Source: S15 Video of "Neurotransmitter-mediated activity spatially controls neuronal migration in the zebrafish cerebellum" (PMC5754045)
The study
The authors film tegmental hindbrain nuclei neurons (THNs) in living zebrafish embryos and use optogenetics and drugs to test whether membrane polarization and neurotransmitters affect their migration. THNs are known from earlier work to be born at the upper rhombic lip of the cerebellum and to migrate to the tegmental hindbrain.

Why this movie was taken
It is a long-term companion to 4 h cell-tracking drug assays. Three sedated, agarose-embedded atoh1a:KalTA/4xUAS-GFP embryos, recorded in separate experiments, are shown side by side: control (left), hexamethonium, which blocks nicotinic acetylcholine receptors (middle), and CNQX, which blocks AMPA glutamate receptors (right). Drugs were present continuously. Grey signal is GFP driven by the atoh1a promoter, which labels THNs; confocal microscopy. No anatomical structures are labelled in the frames. The printed clock gives developmental age, 31 to 73 hours post fertilization (hpf), over 86 frames, so roughly 30 min per frame if evenly spaced. Scale bar 100 µm.

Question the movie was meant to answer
Does prolonged block of either receptor type change where the GFP-labelled cells are and how they become arranged over time, compared with control?

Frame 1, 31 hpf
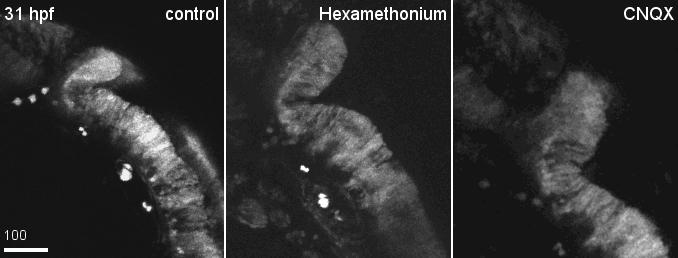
The system is the rhombic lip, the dorsal germinal edge of the hindbrain. Progenitors there express atoh1a and produce successive neuronal populations. The KalTA4/UAS relay amplifies the promoter's output, and because GFP is stable it should keep marking daughters after they leave, so the signal shows both source tissue and emigrants. From earlier work, THNs leave the upper rhombic lip, cross the cerebellum to the midbrain-hindbrain boundary (MHB), then follow it ventrally to form clusters (PMC6132429). Acetylcholine or glutamate could influence that journey by opening cation-permeable receptors and depolarizing the migrating cells. Hexamethonium and CNQX test whether the nicotinic and AMPA routes are needed.

At 31 hpf, most labelled cells still belong to a continuous, sharply folded neuroepithelium in all three embryos. Fine striations across its thickness fit elongated, side-by-side epithelial cells. The paper's labelled overview of this same control embryo places the upper rhombic lip at the lobe's caudal edge and the MHB along its rostral, outer face. The lobe is therefore the cerebellum, the bend is the ventral end of the MHB, and the long band is probably the lower rhombic lip. No bright cluster stands out at the bend yet. The few rounded cells apart from the band are of unknown identity, although the brightest pairs could be hair cells of the developing ear, which also express atoh1a. The embryos differ in orientation and brightness, so their differing outlines cannot yet be credited to the drugs.

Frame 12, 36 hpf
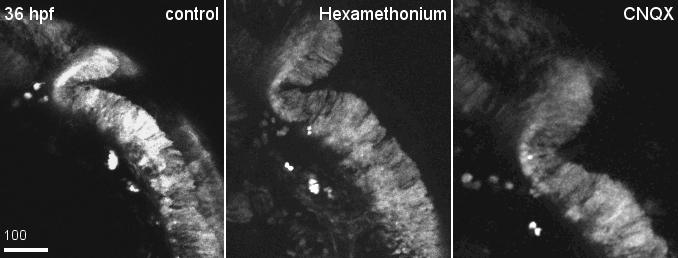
THNs are probably entering their route along the MHB: labelled cells are collecting on the cerebellum's rostral face, away from the dark space that is likely the fourth ventricle. In all three embryos a thin brighter rim sharpens along this face toward the bend. CNQX shows it most clearly, with compact GFP-rich cells appearing from about 33 hpf, the brightest roughly 60 µm from the ventral end of the rim. In this paper's 4 h companion recordings, tracked THNs form just such a layer and move ventrally within it. Here no single cell can be followed, and stronger GFP in cells already there would look similar. No separate ventral cluster has formed yet, and neither drug visibly prevents this early step.

The fold and nearby isolated cells shift together in the CNQX embryo, indicating growth or drift rather than migration, so those isolated cells are not seen emigrating. The brightest cells remain as tight pairs beside the hindbrain, supporting ear hair cells.

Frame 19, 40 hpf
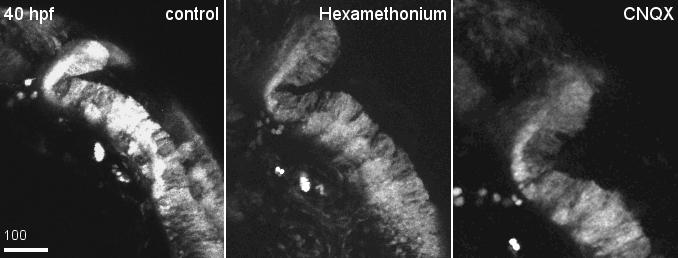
The cerebellum's MHB layer, the expected THN route, is filling, and the lower rhombic lip is also sorting its output outward. In control the layer is a bright sheet from the dorsal lobe to the bend. With CNQX, the few compact cells near the bend give way to a continuous bright layer reaching up the rostral face. Cells entering dorsally from the upper rhombic lip while earlier ones lie ventrally would produce this, though rising GFP would help. With hexamethonium the layer strengthens only modestly, but that embryo is dimmer overall, so a delay cannot be inferred.

In the lower band of the control, a compact group begins to bulge from the outer face just behind the fold around 39 hpf and is distinct by 40. It stays joined to the epithelium, as expected if newborn neurons have left the ventricular side and are packing basally.

Neither drug visibly blocks these accumulations. Presumed ear hair cells shift with the neighbouring tissue, again suggesting growth or drift.

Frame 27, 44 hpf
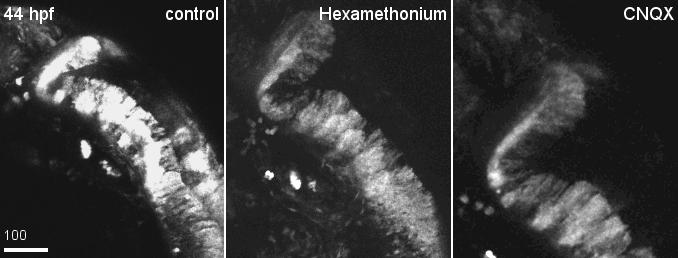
THNs now probably occupy the whole length of the MHB and are clustering at its ventral end. With CNQX the layer narrows and lengthens into a strip, and by 41 to 43 hpf a GFP-rich knot stands out at the bend, about 1.4 to 1.6 times as bright as the strip. The brightest cells come to lie about 35 µm from the ventral end of the layer, compared with about 50 µm at 41 hpf. Cells streaming ventrally and piling up would do this, and it is where ventral clusters lie in the companion recordings. No single cell can be followed, and stretching as the fold opens could thin the strip. The inner side of the bend meanwhile fades to sparse striations.

Control keeps its intense MHB layer, and a small compact group becomes distinct just behind its ventral end from about 43 hpf. It may be a ventral cluster or the front of the lower lip. Hexamethonium gains a clearer, fainter layer, but its bend stays a dim mesh without a knot.

The lower band breaks into GFP-rich columns separated by dim gaps. In other zebrafish work, atoh1a-derived neurons form arch-like structures matching rhombomere boundaries by 48 hpf (PMC6996848), which may explain this spacing.

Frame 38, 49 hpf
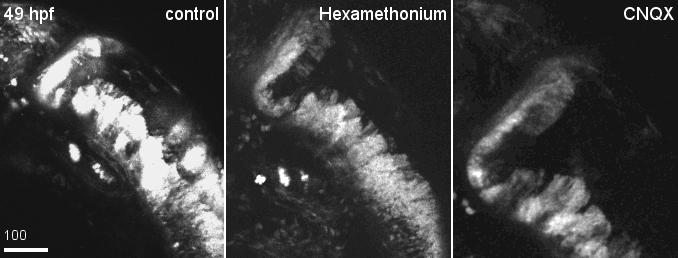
The upper rhombic lip is losing its labelled epithelium while the MHB layer keeps its cells. With CNQX, the sparse striations lining the inside of the bend almost vanish by 49 hpf, and the strip becomes thicker and granular, as if made of packed cell bodies. This fits progenitors losing GFP while postmitotic neurons retain it, though cells moving outward or leaving the optical plane could contribute. The ventral knot keeps its brightness, so it stands out less mainly because the strip is catching up, as would happen if more cells enter the MHB behind the first arrivals.

In control, the bright dorsocaudal end of the lobe, the upper rhombic lip, becomes joined to the MHB layer only by a narrow bridge. Hexamethonium loses ventricular signal too but keeps its layer, so neither block prevents this sorting. Its bend remains dimmer than the dorsal part of its layer.

Rostral to the MHB, granular cells brighten in the control's midbrain, probably the tectum. They are a separate atoh1a-reporter population, not arriving THNs.

In the lower band, the CNQX outer group rounds up by about 46 hpf and stays joined to its column, while control's front end becomes a distinct block.

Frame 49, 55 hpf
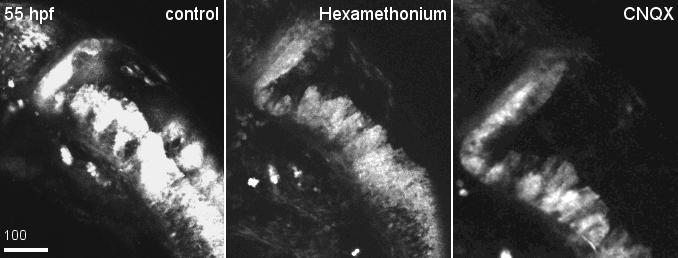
The upper rhombic lip is being emptied of labelled epithelium while GFP-retaining neurons stay along the MHB. In control, the dorsocaudal end of the lobe loses GFP from about 52 hpf as the MHB layer stays intense, consistent with a source winding down. With CNQX, the dim ventricular part of the lobe shrinks, and the strip brightens and overtakes the ventral knot. Much of that reversal comes in one step near 52 to 53 hpf, with an abrupt shift of the tissue, so a changed optical plane probably contributes. The knot and the compact group just behind it persist. In other zebrafish recordings, granule neurons also leave the upper rhombic lip for the MHB from 48 hpf (PMC2766073), so later cells in this layer need not all be THNs.

In the lower band with CNQX, the first outer group, joined to its column until about 52 hpf, becomes a compact ball by 54. The striated epithelium beside it thins, so loss of labelled neighbours, or the same plane shift, could isolate it without it moving.

Control's lower-band gaps widen and its midbrain cells keep brightening. With hexamethonium, the lobe's ventricular striations fade, a gap opens behind the bend, and the bend dims to little more than half the brightness of the dorsal layer. Neither drug visibly stops this partitioning.

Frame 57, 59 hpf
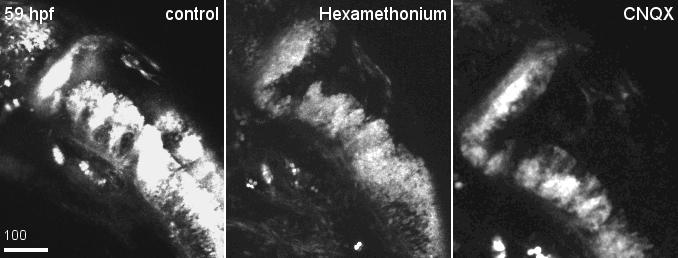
The neurons along the MHB continue to consolidate. In the CNQX embryo, the strip condenses into a thick, intense core along the middle of the cerebellum's rostral face from about 57 hpf, while the bend becomes relatively dimmer but keeps its knot and the group behind it. Because it brightens after the ventral cells had gathered, the core probably contains later-arriving upper-lip neurons, perhaps granule neurons. GFP build-up or growth through the optical plane could also contribute. In control, the upper rhombic lip's remaining signal nearly disappears while its MHB layer stays intense. With hexamethonium the dorsal layer brightens slightly, while the bend stays about half as bright.

In the lower band with CNQX, ventricular striations become sparser as the neighbouring outer group brightens, consistent with progenitor decline. The compact ball dims slightly and stays against its neighbours, so it is not detaching. In control, dark pockets open between labelled columns, and faint fibres beneath them are probably neurites.

Thin labelled strands across the ventricular space in all three embryos are probably stretched roof cells. Neither drug visibly stops this partitioning, but with no cell tracked, how quickly THNs reach the ventral clusters cannot be read.

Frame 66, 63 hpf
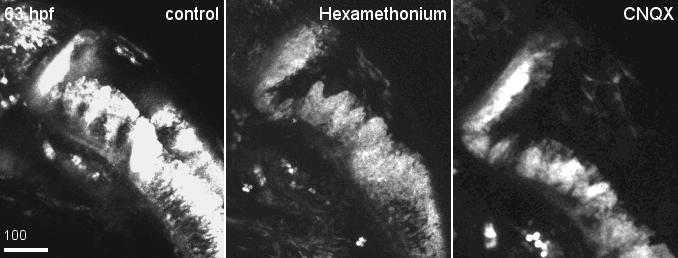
The MHB population keeps consolidating in place. In the CNQX embryo, the intense core gradually extends along the cerebellum's rostral face toward the bend, where the earlier knot and the compact group behind it remain visible. Ventral movement along the MHB is the known route and would explain the extension, but rising GFP in stationary neurons would look the same. Control's layer stays intense, and with hexamethonium the bend stays about half as bright as the dorsal layer.

In the lower band with CNQX, the ventricular dome of striated epithelium flattens and dims, while a second outer group, farther from the bend, becomes compact and intense by about 62 hpf. Progenitor decline beside GFP-retaining neurons fits both changes. Faint labelled haze also appears beneath these groups, probably neurites like those suggested in control.

With hexamethonium, clefts deepen slightly between columns on the ventricular side, so partitioning continues there too. Neither block visibly stops regional organization. Without tracked cells, a change in THN speed would not be seen.

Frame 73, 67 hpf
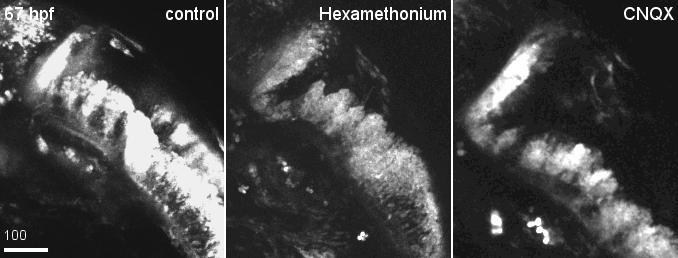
The labelled neurons are probably now building a fibre layer beneath the lower band's cell bodies. In the CNQX embryo, the faint haze under that band widens gradually from about 64 hpf into a dim sheet with a defined outer edge, and dark pockets separate it from the packed cells. Control shows streaks running parallel to the band, joined to it by labelled columns. Axons growing from these groups into a shared longitudinal tract would explain both, supporting the earlier neurite reading, although no growth cone can be followed and growth may be bringing existing fibres into the plane. With hexamethonium a dim diffuse layer also lies under the band, but it does not resolve into streaks in that dimmer embryo.

Along the MHB with CNQX, the strip stops intensifying, and the ventral knot fades by about a third and blends with its neighbours. Cells leaving the plane or losing reporter expression could explain this, since no group is seen moving away. In the lower band, the last ventricular striations thin further while a compact GFP-rich patch persists. Hexamethonium otherwise barely changes.

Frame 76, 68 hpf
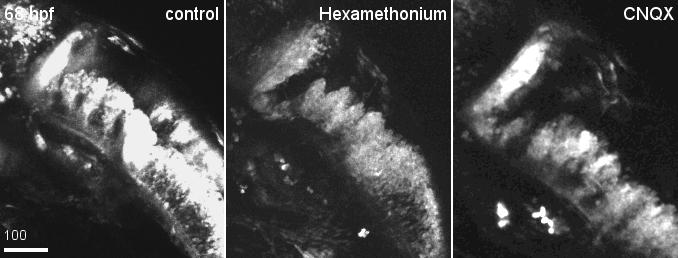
The hindbrain neurons' fibre layer is resolving into a tract with cross-connections, most clearly in the CNQX embryo. A thin labelled line sharpens along the outer edge of its haze, and fine oblique strands appear between the packed cell bodies and this layer, beside a dark pocket. Neurons sending axons outward into a shared longitudinal tract would produce this, so the neurite reading gains support, and AMPA block does not visibly prevent it. A small labelled spot in the pocket stays put and could be a cell body or a fibre bundle cut across.

The whole CNQX hindbrain shifts together with the presumed ear hair cells, while faint granular epithelium reappears on the ventricular side of the lower band and the groups at the ventral end of the MHB blur. Tissue moving through the optical plane probably explains much of this, so some of the ventricular loss I attributed to progenitor decline may also have been a focus effect.

Control and hexamethonium barely change. The MHB layer persists in all three embryos, with no new group appearing at its ventral end.

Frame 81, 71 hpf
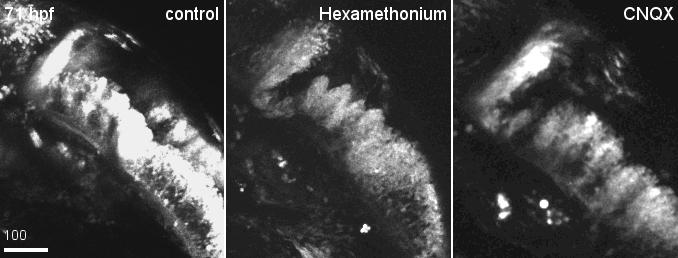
The hindbrain neurons are mostly keeping the arrangement they had reached, with cell-body groups beside a fibre layer. In control, paired streaks beneath the lower band grow more distinct by 71 hpf, as parallel axon bundles in one tract would look. In the same interval the gaps between columns blur and nearby presumed ear cells fade, so a change of optical plane may contribute. With CNQX, the oblique strand and the spot in the pocket persist, but the tract's sharp outer line softens, so last note's sharpening was probably partly a focus effect.

Also with CNQX, the MHB strip dims toward the bend while its dorsal part stays intense, and the ventral groups stay faint, so no further ventral build-up is visible. Because this embryo is still shifting, loss of ventral cells from the plane is as likely as real dimming. Between about 69 and 70 hpf, its chain of presumed hair cells gives way to one round, intense body beside dimmer ones. Rounding of a damaged cell is possible, but so is a shift in plane.

Hexamethonium barely changes, with the bend still about half as bright as its dorsal MHB layer.

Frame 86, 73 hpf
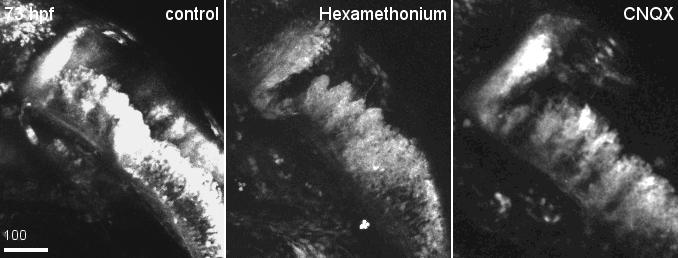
The labelled populations end the movie in the arrangement they already held: packed neurons along the MHB, a lower band of columns, and fibres beneath it. In the CNQX embryo, the dorsal MHB core stays intense and the groups at the bend remain faint but present. A compact GFP-rich patch persists at the lower band's ventricular edge, so some GFP-rich cells remain there at 73 hpf.

The round body among the presumed ear hair cells disappears within about half an hour while its neighbours hold, which fits clearance or drifting away of a dying cell better than a wholesale focus shift. The remaining ear cells then fade more gradually, as they do in control, where the paired streaks also soften; movement through the optical plane is likely there.

Hexamethonium barely changes. Over the whole movie, neither block stopped labelled cells from lining the MHB. A bright ventral knot formed with CNQX, whereas the hexamethonium bend stayed dim. With one embryo per condition, different orientations and no tracked cell, differences in THN speed or number remain unresolved.

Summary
The atoh1a-expressing rhombic lip makes successive neurons, and stable GFP can mark both progenitors and their descendants. The paper's labelled overview of the same control embryo shows that the lobe is the cerebellum, with the upper rhombic lip at its caudal edge and the MHB along its rostral face. THNs are known to cross to the MHB and follow it ventrally to form clusters (PMC6132429). At 31 hpf the labelled tissue was a folded, striated epithelium in all three embryos. From 33 to 44 hpf a GFP-rich layer, probably mostly THNs, filled the MHB face, and with CNQX a bright knot formed at its ventral end by 41 to 43 hpf. From 44 to 59 hpf the upper lip lost labelled epithelium while the MHB layer persisted. In control the lip itself nearly disappeared from view. Later cells in the layer may include granule neurons, known to head for the MHB from 48 hpf (PMC2766073). Meanwhile the lower band broke into columns, and midbrain cells lit up in control. By 67 hpf fibres, probably axons, lay beneath the lower band in control and CNQX, with a dimmer diffuse layer in hexamethonium. To 73 hpf the arrangement largely held, though the CNQX ventral groups faded as that embryo shifted.

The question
Partly. Labelled cells came to line the MHB in all three embryos by 44 hpf, and the lower band became columnar (59 to 73 hpf), so neither block prevents entry into the THN route or this coarse rearrangement. The ventral end differed. CNQX formed a bright knot (41 to 49 hpf), control a small compact group behind the bend (from 43 hpf), while the hexamethonium bend stayed a dim mesh, about half as bright as its dorsal layer from 59 hpf. That direction agrees with this paper's 4 h companion recordings, whose captions report slower THNs with hexamethonium and faster ones with CNQX. This movie alone cannot credit the difference to the drugs: there is one embryo per condition, brightness and orientation differ from the start, the control is saturated, the optical plane shifts with CNQX, and no single cell was followed.

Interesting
1. The lower band becomes scalloped columns separated by gaps in every embryo (44 to 73 hpf). Atoh1a-derived neurons form arches matching rhombomere boundaries by 48 hpf in other work (PMC6996848), so the columns may reflect segmentation. The pattern is fairly certain, its cause is not. Test: combine the reporter with rhombomere-boundary and neuronal markers.

2. With hexamethonium the MHB layer forms but no bright ventral knot follows (44 to 73 hpf). Nicotinic block may slow THNs so that fewer reach the ventral end, or that end may simply lie out of plane in a dim embryo. I am fairly sure of the dim bend and have low confidence in a drug effect. Test: image whole volumes in several brightness-matched embryos and count ventral cells over time, with drug washout.

3. One presumed ear hair cell in the CNQX embryo appears as a round, intense body near 70 hpf and is gone by 72. It may have died and been cleared, or drifted out of plane. Confidence is low. Test: hair-cell and cell-death markers, with counts in untreated and CNQX ears.

